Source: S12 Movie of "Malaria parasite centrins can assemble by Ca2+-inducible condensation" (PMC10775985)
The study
The authors examine how centrins, small calcium-binding proteins found at the centriolar plaque (the parasite's microtubule organizing center), behave as purified proteins and inside Plasmodium falciparum growing in human red blood cells. They built an inducible plasmid to raise centrin levels in the parasite.

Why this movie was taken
It is part of the live imaging of parasites with raised centrin levels. It shows a schizont (the stage of nuclear multiplication) overexpressing PfCen1-GFP from pFIO+, the plasmid version with the stronger hsp86 promoter, switched on with rapamycin about 48 h before imaging. Green is PfCen1-GFP; magenta is SPY650-Tubulin, a live microtubule dye. Left panel: microtubules only; right panel: both channels. Spinning disk confocal, maximum intensity projection, 37°C, one frame every 5 min, clock printed from 0 to 30 min. Image dimensions are given as 15 x 15 µm, presumably for each panel. DNA and the red blood cell are not shown.

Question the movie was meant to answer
Where in the parasite is the overexpressed centrin, and how does its position relative to the microtubule signal behave over time?

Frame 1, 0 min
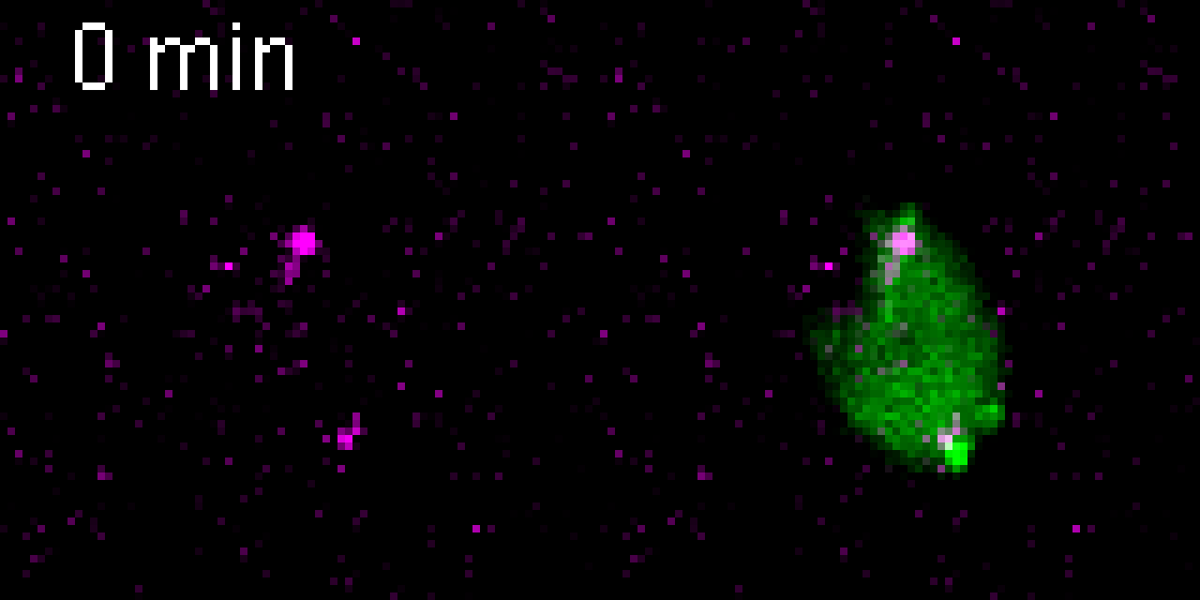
The schizont multiplies its nuclei inside the red blood cell by closed mitosis, with the nuclear envelope staying intact. Each spindle is organized by a centriolar plaque, which has no centrioles. In earlier work, centrins occupy the plaque's outer, extranuclear part, while microtubules grow from a compartment just inside the nucleus (PMC8473725). Centrin and tubulin should therefore sit side by side rather than overlap fully. Centrins bind calcium and can self-assemble, so excess PfCen1 tests whether surplus protein stays soluble, loads onto plaques or gathers elsewhere.

After about two days of induction, this parasite holds a large soluble PfCen1-GFP pool, seen as diffuse signal through the cell body. Some is already concentrated: the brightest focus lies at the cell edge, about 0.5 µm outside a small microtubule focus. That spacing would suit an outer plaque next to nuclear microtubules, but position alone cannot separate a plaque from surplus centrin gathered beside one. In a companion movie of this line, edge foci formed hours before any microtubule focus appeared in the cell. A fainter peripheral centrin spot nearby lacks clear tubulin signal, so it too could be an ectopic accumulation. At the opposite end, a stronger microtubule focus with a short tail, probably a spindle or hemispindle, carries no centrin clearly above the soluble pool. Faint tubulin-channel signal clusters in a shallow, centrin-poor indentation on one flank, perhaps hemozoin in the digestive vacuole. Without DNA staining, I cannot assign these foci to nuclei.

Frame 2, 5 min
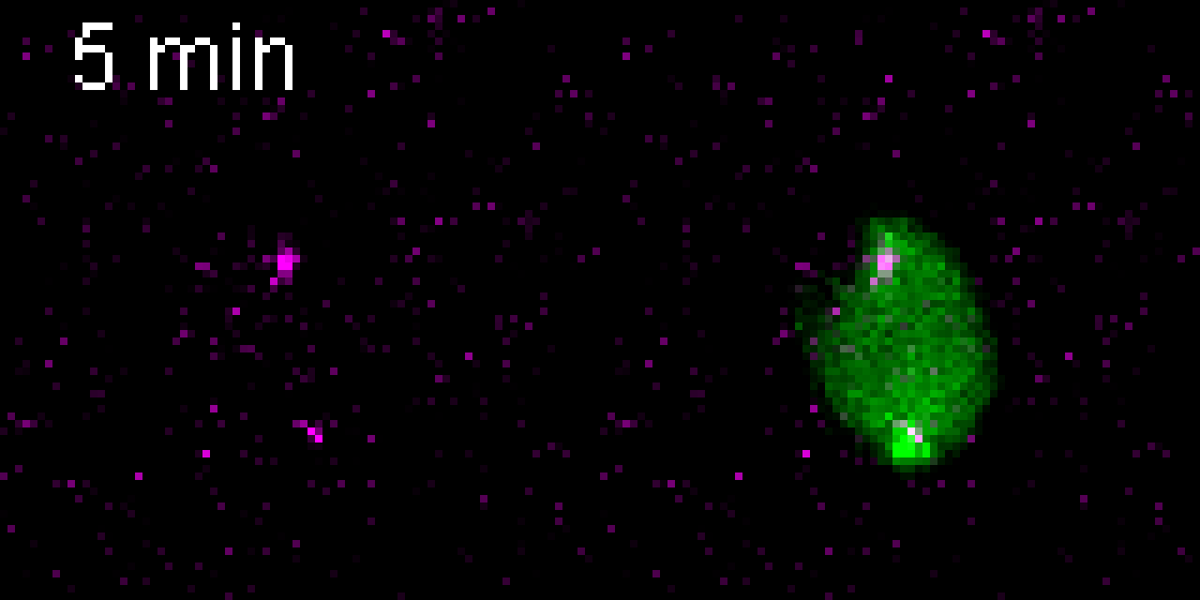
The excess PfCen1-GFP is now held in one larger accumulation at the parasite's edge. The bright focus has widened only slightly, from roughly 0.6 to 0.7 µm, but holds about 60% more signal above the surrounding cytoplasm (a rough figure, because its centre is at the display limit), while the separate peripheral spot about 1.4 µm away is no longer visible. The spot may have fused with the main focus, which would suit a mobile, self-associating centrin assembly. However, fusion fell between frames, so the spot may instead have dissolved while the focus recruited soluble PfCen1, or rotation may have overlaid the two in projection. The diffuse pool remains large, so most of the surplus has not been drawn in.

The small microtubule focus still lies on the accumulation's inner side, although it has shifted laterally around it. The two have moved together by about 1 µm, which supports association with a centriolar plaque, though the cell also turned and changed outline. At the opposite end, the microtubule structure looks smaller and its tail shorter, either through partial disassembly or tilting, and centrin there still does not stand out clearly from the soluble pool.

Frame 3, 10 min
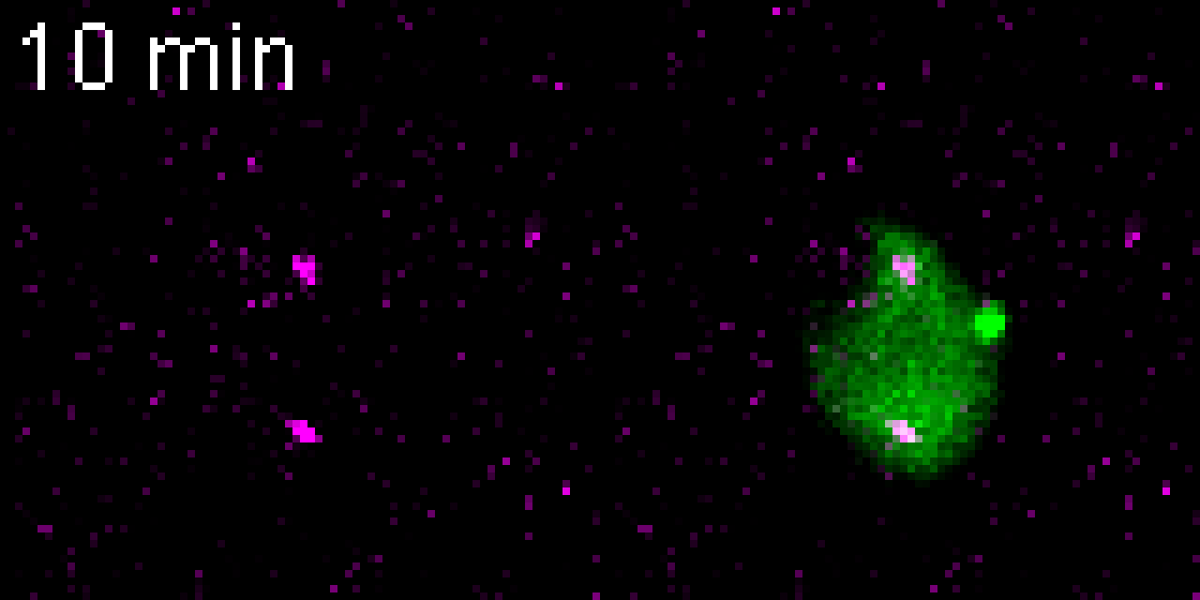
The large PfCen1-GFP accumulation has parted from the microtubules, which suggests that much of it is an extra assembly of surplus centrin rather than a fixed part of a centriolar plaque. A focus of similar size, about 0.7 µm, now sits on the parasite's flank, roughly 3.5 µm from the microtubule focus it adjoined and with no clear tubulin signal of its own. If it is the same body, it moved about 3.6 µm in five minutes. Dissolution at one site and reassembly at another cannot be excluded, but in a companion movie of this line a single bright focus also jumps about 3 µm between frames and keeps its brightness. Whole-cell rotation alone explains this poorly, because both microtubule foci shifted by only about 0.6 µm or less.

The abandoned microtubule focus persists, with about twice its earlier tubulin signal, so losing the accumulation did not cost it its microtubules. Centrin over it does not stand out from the dense soluble pool at this end of the cell, so any plaque-bound centrin it retains is too little to identify. My earlier reading of shared movement as support for plaque association is therefore weakened: their contact was transient, or only apparent in projection.

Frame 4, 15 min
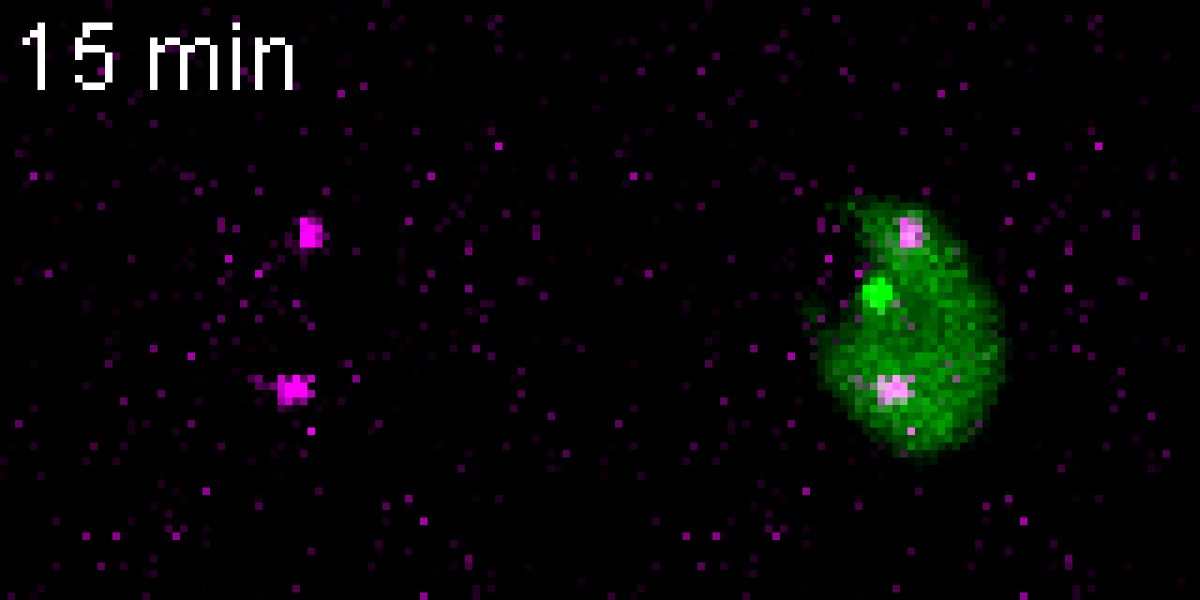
The surplus PfCen1-GFP assembly stays condensed but keeps changing position independently of the microtubules, as expected if it is not anchored to either centriolar plaque. A single focus of similar size (about 0.7 µm) now lies on the opposite flank, beside an indentation in the parasite. The two microtubule foci moved together by about 1 µm, still roughly 4 µm apart, so the parasite drifted; relative to them, centrin shifted by nearly 3 µm.

Rotation around the axis joining the microtubule foci could also carry centrin across while leaving them in place, but the indentation remains on the same side, arguing against a large turn. A free body this small could probably cover that distance by diffusion, so motor transport is not required. Dissolution and reassembly remain possible.

Both microtubule foci keep some centrin signal, though it barely exceeds the soluble pool. One has broadened with a faint extension, from either microtubule growth or tilting.

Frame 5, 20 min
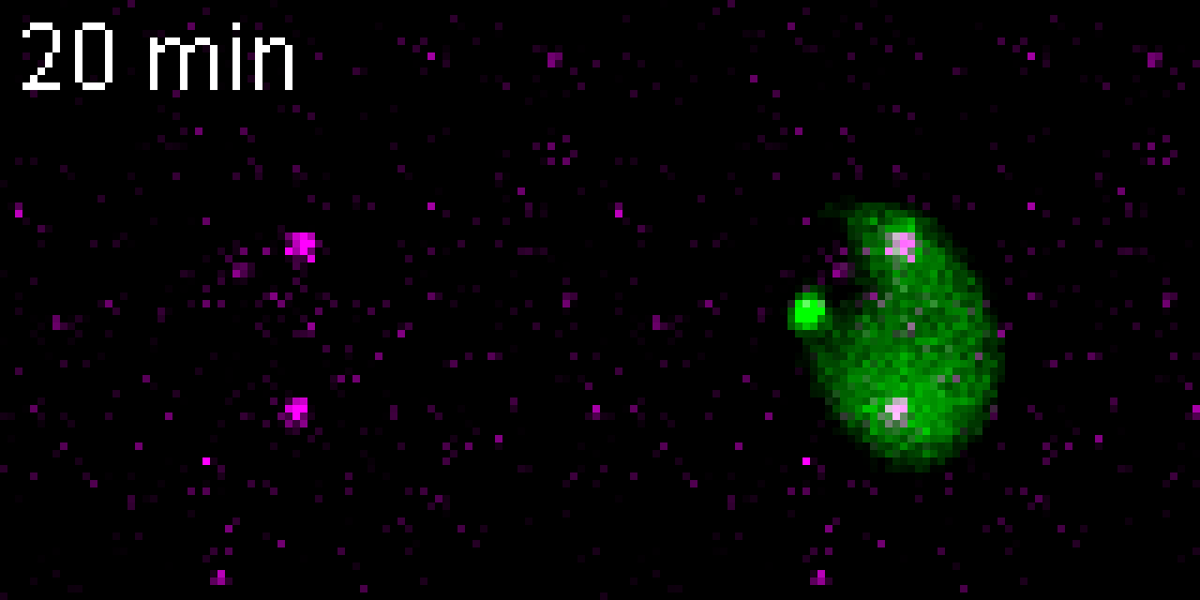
The surplus PfCen1-GFP assembly keeps its size (about 0.7 µm) and condensed state while moving without the microtubules. It has shifted about 1.8 µm outward, to the far side of the centrin-poor notch, while both microtubule foci moved only about 0.5 µm, in roughly the same direction.

The notch may not be empty space. Faint centrin signal already marked its outer margin at 15 min, where the assembly now sits, so a thin rim of cytoplasm could surround an organelle that excludes centrin, probably the hemozoin-filled digestive vacuole. Weak signal in the tubulin channel has clustered at this place since the first frame, several times above the level outside the cell, which fits a real compartment. In a companion movie of this line, a similar notch later appears as a dark compartment closed by a thin centrin-containing rim. The assembly would then have travelled around it. Without a membrane or hemozoin marker, I cannot exclude a protrusion or release from the parasite.

Neither microtubule focus lost or gained obvious centrin as the assembly moved. Neither has stretched into an elongated spindle, and the broadened one is compact again, so its earlier extension was not sustained growth; tilting, brief microtubule turnover or weak signal could explain it.

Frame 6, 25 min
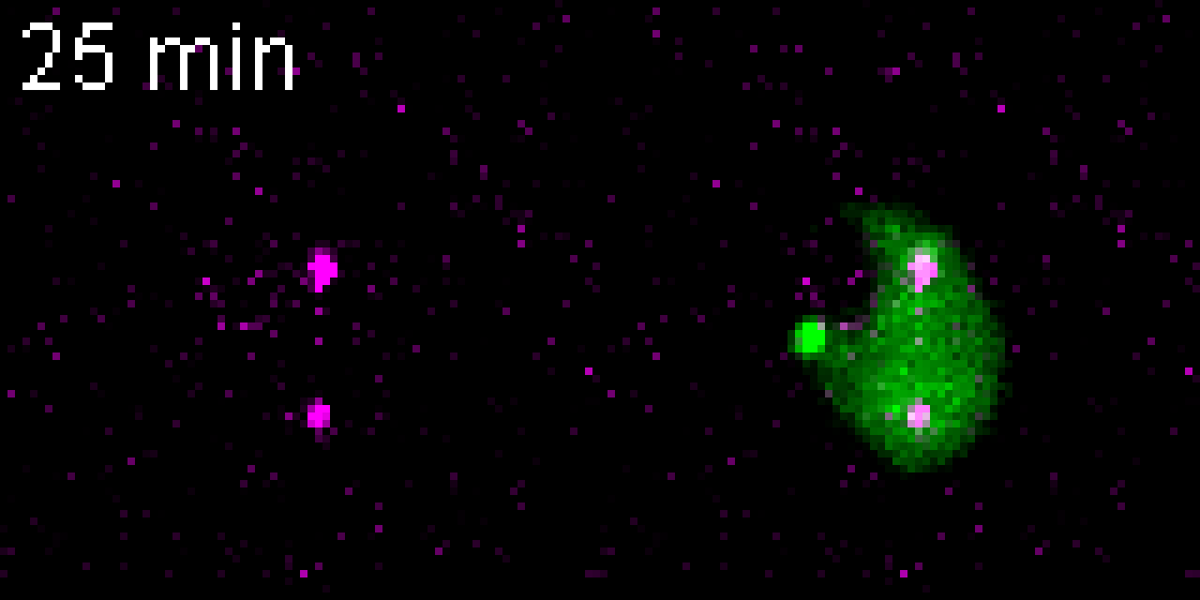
The surplus PfCen1-GFP assembly has almost stopped roaming. It stays about 0.7 µm across and moved about 0.6 µm, similar to each microtubule focus, against the jumps of about 1.8 to 3.6 µm in the three preceding intervals. It sits at the tip of a tapering arm of cytoplasm that borders the notch and still carries soluble centrin, so release from the parasite now looks less likely. Confinement in this thin rim, perhaps between the digestive vacuole and the parasite surface, could explain the slowdown, though one quiet interval does not prove trapping. The notch has widened, and the weak tubulin-channel signal inside it persists, as it has from the start; this could be hemozoin-related or stray dye signal, and is too sparse to call microtubules.

The microtubule focus nearer the notch has gained about a third in tubulin signal and is slightly elongated, with centrin now modestly enriched on its outer side, as expected for a plaque. The foci are slightly closer, about 3.7 µm. If they belong to separate nuclei, this spacing says nothing about spindle length; neither focus has itself stretched into a long spindle.

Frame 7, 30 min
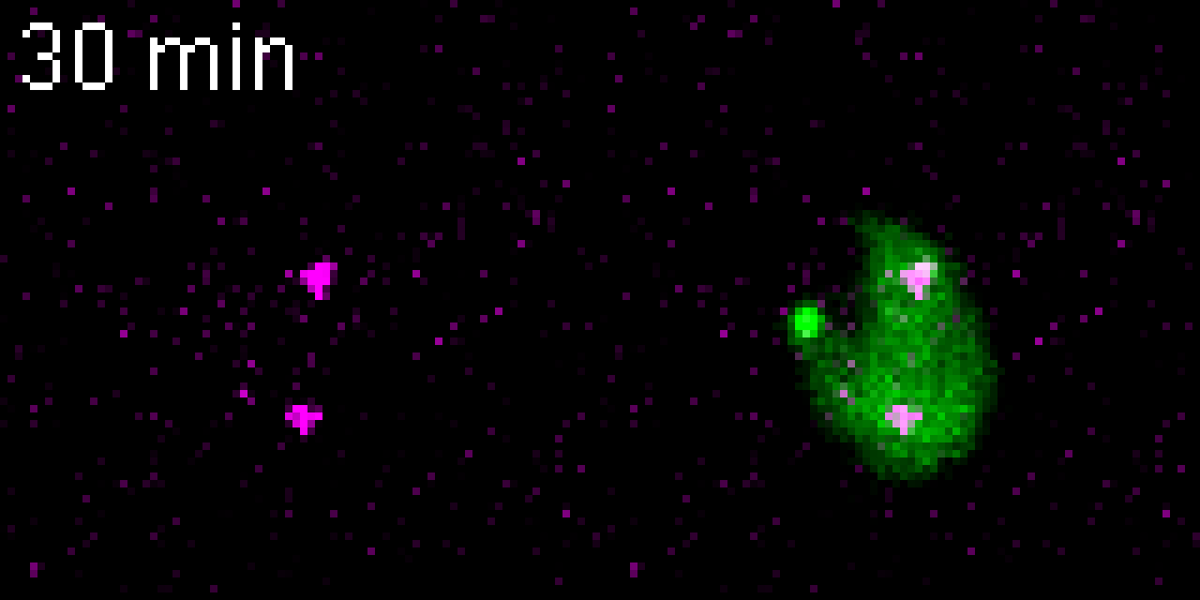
The surplus PfCen1-GFP assembly stays parked for a second interval, which strengthens the case for confinement. It moved only about 0.4 µm, about as much as the microtubule foci, and remains at the tip of the cytoplasmic arm, now curving further around the notch. Arms on both sides of this centrin-free space fit cytoplasm wrapped around an excluding organelle, probably the digestive vacuole. In a companion movie of this line, a roaming focus likewise settled on the rim beside such a notch and stayed there. The weak tubulin-channel signal in the notch has faded but still exceeds the level outside the cell, so it marks the compartment rather than a defined microtubule structure.

The assembly persists within a still large soluble pool, about 3 µm or more from either microtubule focus. The focus nearer the notch again shows slight centrin enrichment on its outer side, consistent with a small plaque-bound pool. The other focus has broadened modestly, and the two are about 3.5 µm apart. Neither stretched into a long spindle, which is unsurprising: the first mitotic spindle phase lasts about 100 min in unperturbed parasites (PMC10180636).

Over 30 minutes, excess centrin therefore formed a lasting, mobile accumulation largely independent of microtubules. Self-assembly could explain this, but whether it is liquid-like or a solid aggregate would need fusion or photobleaching evidence.

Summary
*P. falciparum* multiplies its nuclei by closed mitosis, with microtubules organized from centriolar plaques. Earlier work places centrin at the plaque's outer, extranuclear part (PMC8473725). After two days of induction, this schizont carries a large soluble PfCen1-GFP pool plus a condensed surplus.

At 0 min the brightest centrin focus lay just outside one of two microtubule foci, with a fainter centrin spot nearby. By 5 min there was one accumulation with more signal, through fusion, recruitment or overlap in projection. By 10 min a similar accumulation sat on the flank, about 3.5 µm from that microtubule focus. At 15 min it lay across the cell beside a centrin-poor notch, and at 20 min on the notch's far side. From 25 to 30 min it stayed nearly still at the tip of a cytoplasmic arm.

Both microtubule foci persisted, and neither stretched into a long spindle. Half an hour is short against the roughly 100 min of the first mitotic spindle phase in unperturbed parasites (PMC10180636). Dissolution and reassembly between frames remain possible, so one continuous body is likely but unproven.

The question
Overexpressed PfCen1-GFP is found in two main places: diffusely through the cytoplasm, and in one bright accumulation of about 0.7 µm. That accumulation adjoins a microtubule focus at 0 and 5 min, then lies about 1.7–3.5 µm from both foci and changes position independently of them at 10, 15 and 20 min. It remains separate at 25 and 30 min. Centrin at the microtubule foci mostly cannot be told from the soluble signal; slight outer enrichment at the focus nearer the notch, at 25 and 30 min, may be a plaque-bound pool.

The movie answers clearly that the accumulation need not stay with microtubules. It answers only partly whether it ever belonged to a plaque, because the initial contact could be projection overlap. A companion movie of this line, in which centrin foci form hours before the first microtubule focus in the cell, favours a surplus assembly. This is one cell, without a plaque marker.

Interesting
1. One compact accumulation coexists with abundant soluble centrin, and two spots became one by 5 min. This could reflect condensation with coarsening, or a stable aggregate. In the same study, purified PfCen1 forms droplets that fuse and wet surfaces after calcium addition, so a condensate is plausible, though no fusion was captured here. Confidence is moderate for self-assembly and low for liquid behaviour in the cell. Faster three-dimensional imaging for fusion, photobleaching, and assembly-deficient or calcium-binding mutants would test it.

2. The accumulation slowed beside a persistent centrin-poor notch, flanked by cytoplasmic arms. Weak tubulin-channel signal marks this place throughout, and in the companion movie a similar notch becomes a dark compartment closed by a thin rim, where foci settle. The digestive vacuole may exclude centrin and confine the assembly in such a rim. Confidence is moderate for an excluding compartment and low to moderate for confinement; a surface indentation is the main alternative. Hemozoin imaging with a membrane or vacuole marker would decide.

3. The two microtubule foci came closer, from about 4.8 µm at 0 min to 3.5 µm at 30 min. Nuclei could be repositioning, or their axis tilting in projection. Confidence is high for the projected change and low for real approach. Three-dimensional distances with DNA labelling, compared with uninduced parasites, would separate these and show whether surplus centrin matters.

